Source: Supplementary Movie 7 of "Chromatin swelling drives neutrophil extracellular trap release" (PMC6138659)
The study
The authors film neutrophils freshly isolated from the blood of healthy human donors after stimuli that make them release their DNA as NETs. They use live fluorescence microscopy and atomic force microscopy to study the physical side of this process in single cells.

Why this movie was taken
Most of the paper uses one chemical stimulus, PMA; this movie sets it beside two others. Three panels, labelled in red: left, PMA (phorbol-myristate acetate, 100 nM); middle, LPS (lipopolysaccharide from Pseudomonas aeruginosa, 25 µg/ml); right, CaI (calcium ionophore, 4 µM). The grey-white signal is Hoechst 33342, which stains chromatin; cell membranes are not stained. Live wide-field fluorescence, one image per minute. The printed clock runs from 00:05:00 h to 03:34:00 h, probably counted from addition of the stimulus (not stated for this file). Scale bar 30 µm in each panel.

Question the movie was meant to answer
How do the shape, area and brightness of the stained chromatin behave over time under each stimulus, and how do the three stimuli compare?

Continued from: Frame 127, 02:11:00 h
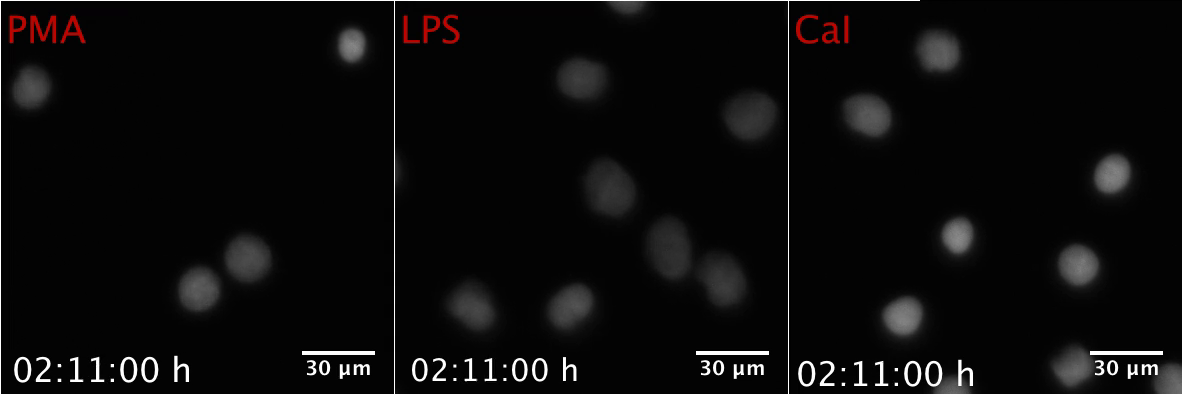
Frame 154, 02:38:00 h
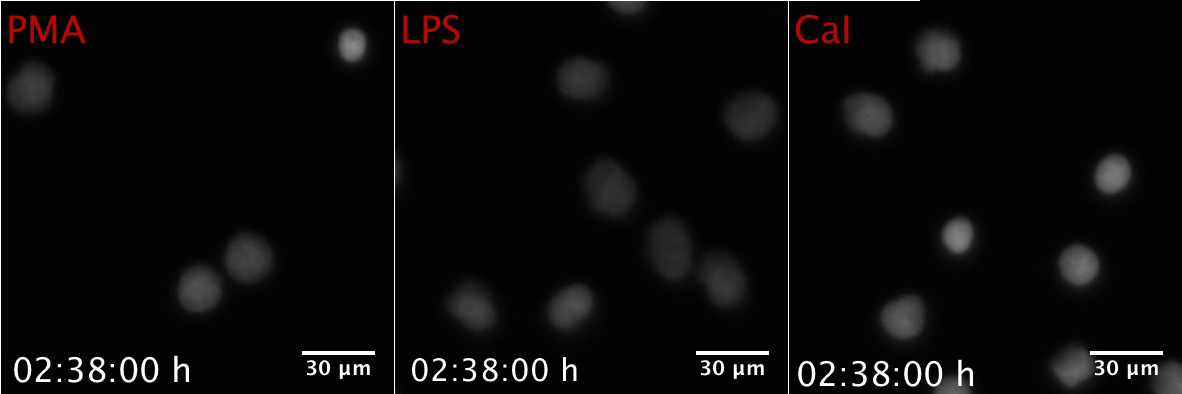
The third PMA neutrophil completes its explosive expansion, and a smaller abrupt step occurs under the ionophore. The upper-left PMA chromatin, which started to jump at 02:11, reaches about 220 µm² by 02:12 and then creeps to about 250, with a slightly lumpy edge. Like the two before it, it ends wider than a rounded PMA neutrophil (about 13–14 µm in the study's membrane-labelled film), so much of this chromatin is probably now outside the ruptured cell as a compact cloud, though no membrane is stained to prove it. The earlier two also keep growing by about a tenth. The fourth stays compact.

In the lower-left ionophore cell, the chromatin holds steady until about 02:21, gains 12% in one minute and about a quarter in all, dims and takes on an angular outline. The compact neighbour keeps its size and dims only slightly, so bleaching cannot explain the change. A local restraint probably gave way, but the step is much smaller than under PMA, so whether this chromatin has also left its cell, or has only moved into the remaining cytoplasm, stays open.

LPS chromatin nearly holds its area, apart from slow growth of about 5% in the narrow and upper-right nuclei, and most other ionophore nuclei are steady.

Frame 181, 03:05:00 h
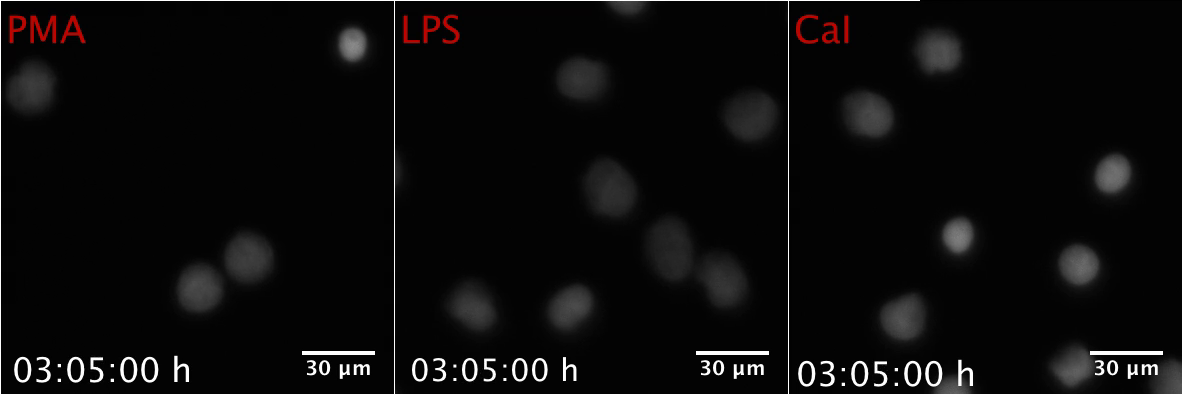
Chromatin is close to a standstill under all three stimuli: over these 27 minutes no neutrophil starts a new abrupt expansion. What continues is slow spreading. The three expanded PMA bodies gain another 2–5% in area, as do the narrow LPS nucleus and the ionophore cell that stepped last, while their Hoechst signal falls by 7–13%. The compact PMA cell under the same light does not dim at all, so bleaching is unlikely to be the main cause in its neighbours; continued thinning or loss of loosened DNA fits better.

The expanded PMA bodies, now 18–19 µm across with smooth or slightly lumpy edges, stay together rather than dispersing. If they are released clouds, as their sudden growth beyond a rounded cell's size suggests, entanglement and attachment to cell remnants or glass probably hold them.

The fourth PMA cell and the small central ionophore cell remain compact and brighter, even though their lobes disappeared long ago. Loss of lobes therefore does not commit a cell to full expansion within this time; perhaps their plasma membrane is still intact, or their chromatin was less modified. Several LPS nuclei, the first to swell, are as large as or larger than the expanded PMA bodies, but their abrupt steps were smaller. The stimuli thus converge on rounded, decondensed chromatin, but differ in timing and route.

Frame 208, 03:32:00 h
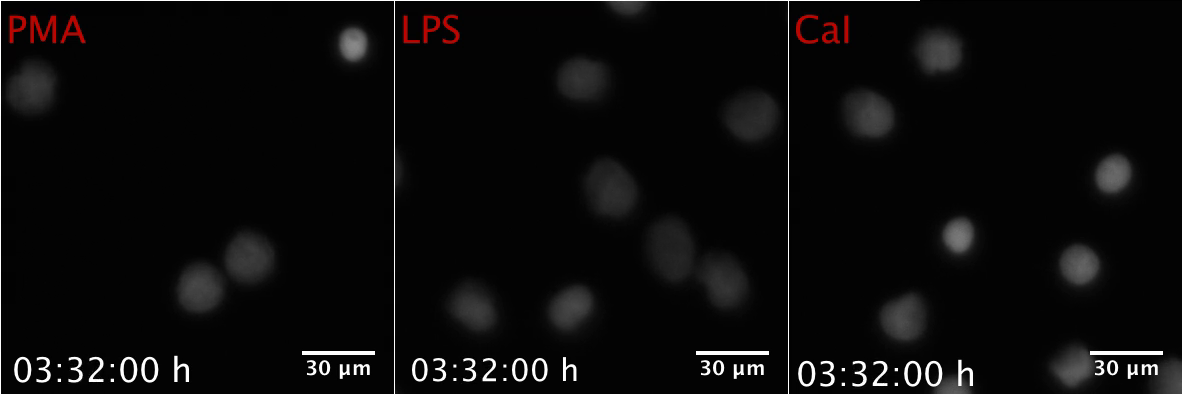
The chromatin stays near its plateau under all three stimuli: no neutrophil changes the area of its DNA by more than about 3–4% in these 27 minutes, and no new abrupt expansion occurs. The three expanded PMA bodies and the narrow LPS nucleus still creep outward by about 3% and fade by 5–7%, while the compact PMA cell neither grows nor fades. Loosened chromatin seems to have nearly run out of swelling, either because its own entangled network resists or because some remnant still encloses it; unstained membranes cannot settle this.

The difference between cells persists. The expanded PMA bodies are about 18–19 µm across, while the compact PMA and central ionophore cells stay near 12–13 µm and brighter. LPS chromatin has been decondensed for about three hours without scattering into visible strands.

The absence of strands does not mean that no NETs formed. The study's membrane-labelled film shows PMA chromatin leaving its cell as a diffuse cloud that stays nearby, and a compact cloud would look in Hoechst much like these rounded bodies. Release is therefore probable for the three PMA cells that expanded abruptly, undecided for LPS and ionophore cells, and least likely in the compact ones.

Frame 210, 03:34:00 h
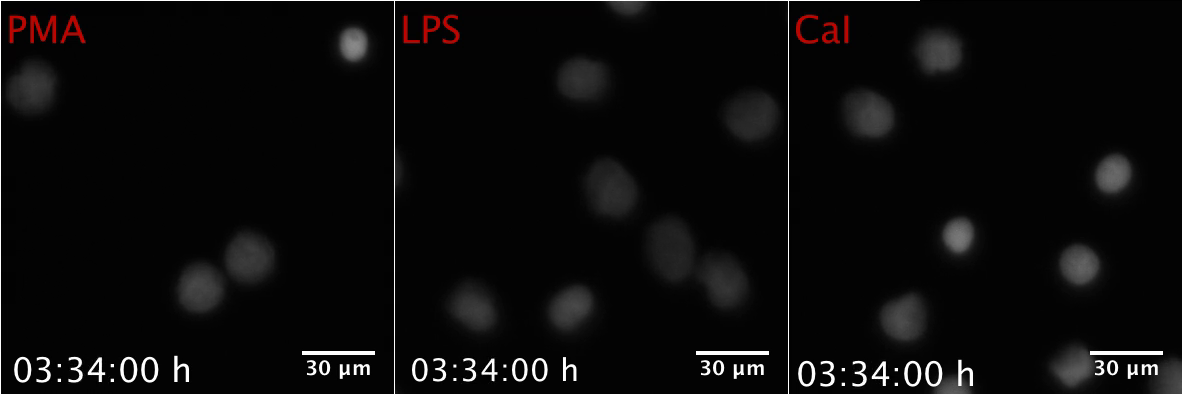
The chromatin does not change under any stimulus in these last two minutes: each neutrophil keeps the outline, width and Hoechst brightness it had at 03:32. The plateau therefore lasts to the end of the recording.

Over the whole movie, all three routes take packed, lobed nuclei to rounded, dimmer and larger chromatin. LPS acts first, from about 00:15–00:18, and swells in stages, with abrupt steps in four cells; ionophore cells switch one by one from about 00:37 to 01:29, and three step again later. PMA cells start between 00:51 and about 01:17. Three of them swell, contract as the cell probably rounds up, and then expand explosively at 01:52, 02:01 and 02:11–02:12, the step most likely to be plasma-membrane rupture and NET release.

Upstream signalling thus seems to set the delay and synchrony, while the later swelling probably follows shared physics, as weakened histone binding lets DNA expand against whatever still encloses it. The contraction before the jump is seen only under PMA, so how the cell body behaves seems to differ between routes. One compact PMA cell and the small central ionophore cell show that full expansion is not guaranteed. With so few cells per group, the ranking is tentative, and membrane rupture is inferred, not imaged.

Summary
Neutrophils keep DNA tightly packed in a lobed nucleus. When histones are modified or cut, by steps known from other work but unseen here, the chromatin can swell until something encloses or balances it. At 00:05 h all nuclei are condensed and lobed. LPS-treated cells respond first: four nuclei begin to widen and dim by 00:18, have about doubled by 00:23, and the last visible one follows from about 00:35. Ionophore-treated cells switch one by one from about 00:37, the last at about 01:29. PMA-treated nuclei begin at about 00:51, 01:02, 01:10 and 01:17. Three PMA cells swell to roughly 140–200 µm², contract to 105–135 µm², and then expand explosively at 01:52, 02:01 and 02:11–02:12, ending near 260–290 µm² (18–19 µm across). Smaller one-minute steps of 10–20% occur in four LPS cells (00:37–01:30) and three ionophore cells (01:13, 01:55, 02:22). From about 02:38 only slow spreading of a few percent continues. The explosive PMA step is probably plasma-membrane rupture and NET release as a compact cloud, but membranes are unstained here.

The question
Largely answered for area, shape and brightness. Under each stimulus, lobed, bright chromatin becomes rounded, dimmer and larger, by about 2-fold in compact cells to more than 6-fold in the largest: compare 00:05 with 03:34. Timing differs: at 00:55 LPS nuclei are swollen, ionophore nuclei mixed, and one PMA nucleus is loosening while three stay condensed. LPS swells early and in stages; PMA starts late and usually swells, contracts and jumps; ionophore onsets are staggered and final sizes vary, the smallest staying near 12–14 µm. The ranking is tentative, with four PMA cells and under ten in the other groups. Dimming is mostly dilution, since the compact PMA cell does not fade under the same light; bleaching or loss of DNA may add elsewhere. Rupture cannot be judged from Hoechst alone.

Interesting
First, one lobe or end of a nucleus can loosen before the rest (LPS, 00:20–00:45; PMA, 01:02–01:27). Histone-modifying enzymes may act locally, or lobes may differ in packing. The observation is fairly secure, the cause is not. Live imaging of a chromatin reporter, with staining for citrullinated histones and elastase in cells fixed at onset, would test it.

Second, swelling and explosive expansion are separate steps. Three PMA cells contract to 12–13 µm across, close to the 13–14 µm of rounded cells in the study's membrane-labelled film, and double within minutes, while the fourth PMA cell stays compact to 03:34. The plasma membrane is the likeliest restraint to fail, because the study's fixed PMA-treated cells lose lamin B1 continuity as swelling starts and the final bodies exceed a rounded cell. I am fairly confident for PMA, much less for the smaller LPS and ionophore steps. A membrane dye plus a cell-impermeant DNA dye, together with Hoechst, would show what gives way.

Third, some LPS nuclei turn and shift at 00:10–00:18, just before and as swelling begins. Cytoskeletal activity could accompany or promote onset, or simply reflect weaker adhesion. Confidence is low. Actin imaging, and actin or myosin inhibitors with onset times measured in many cells, would test this.

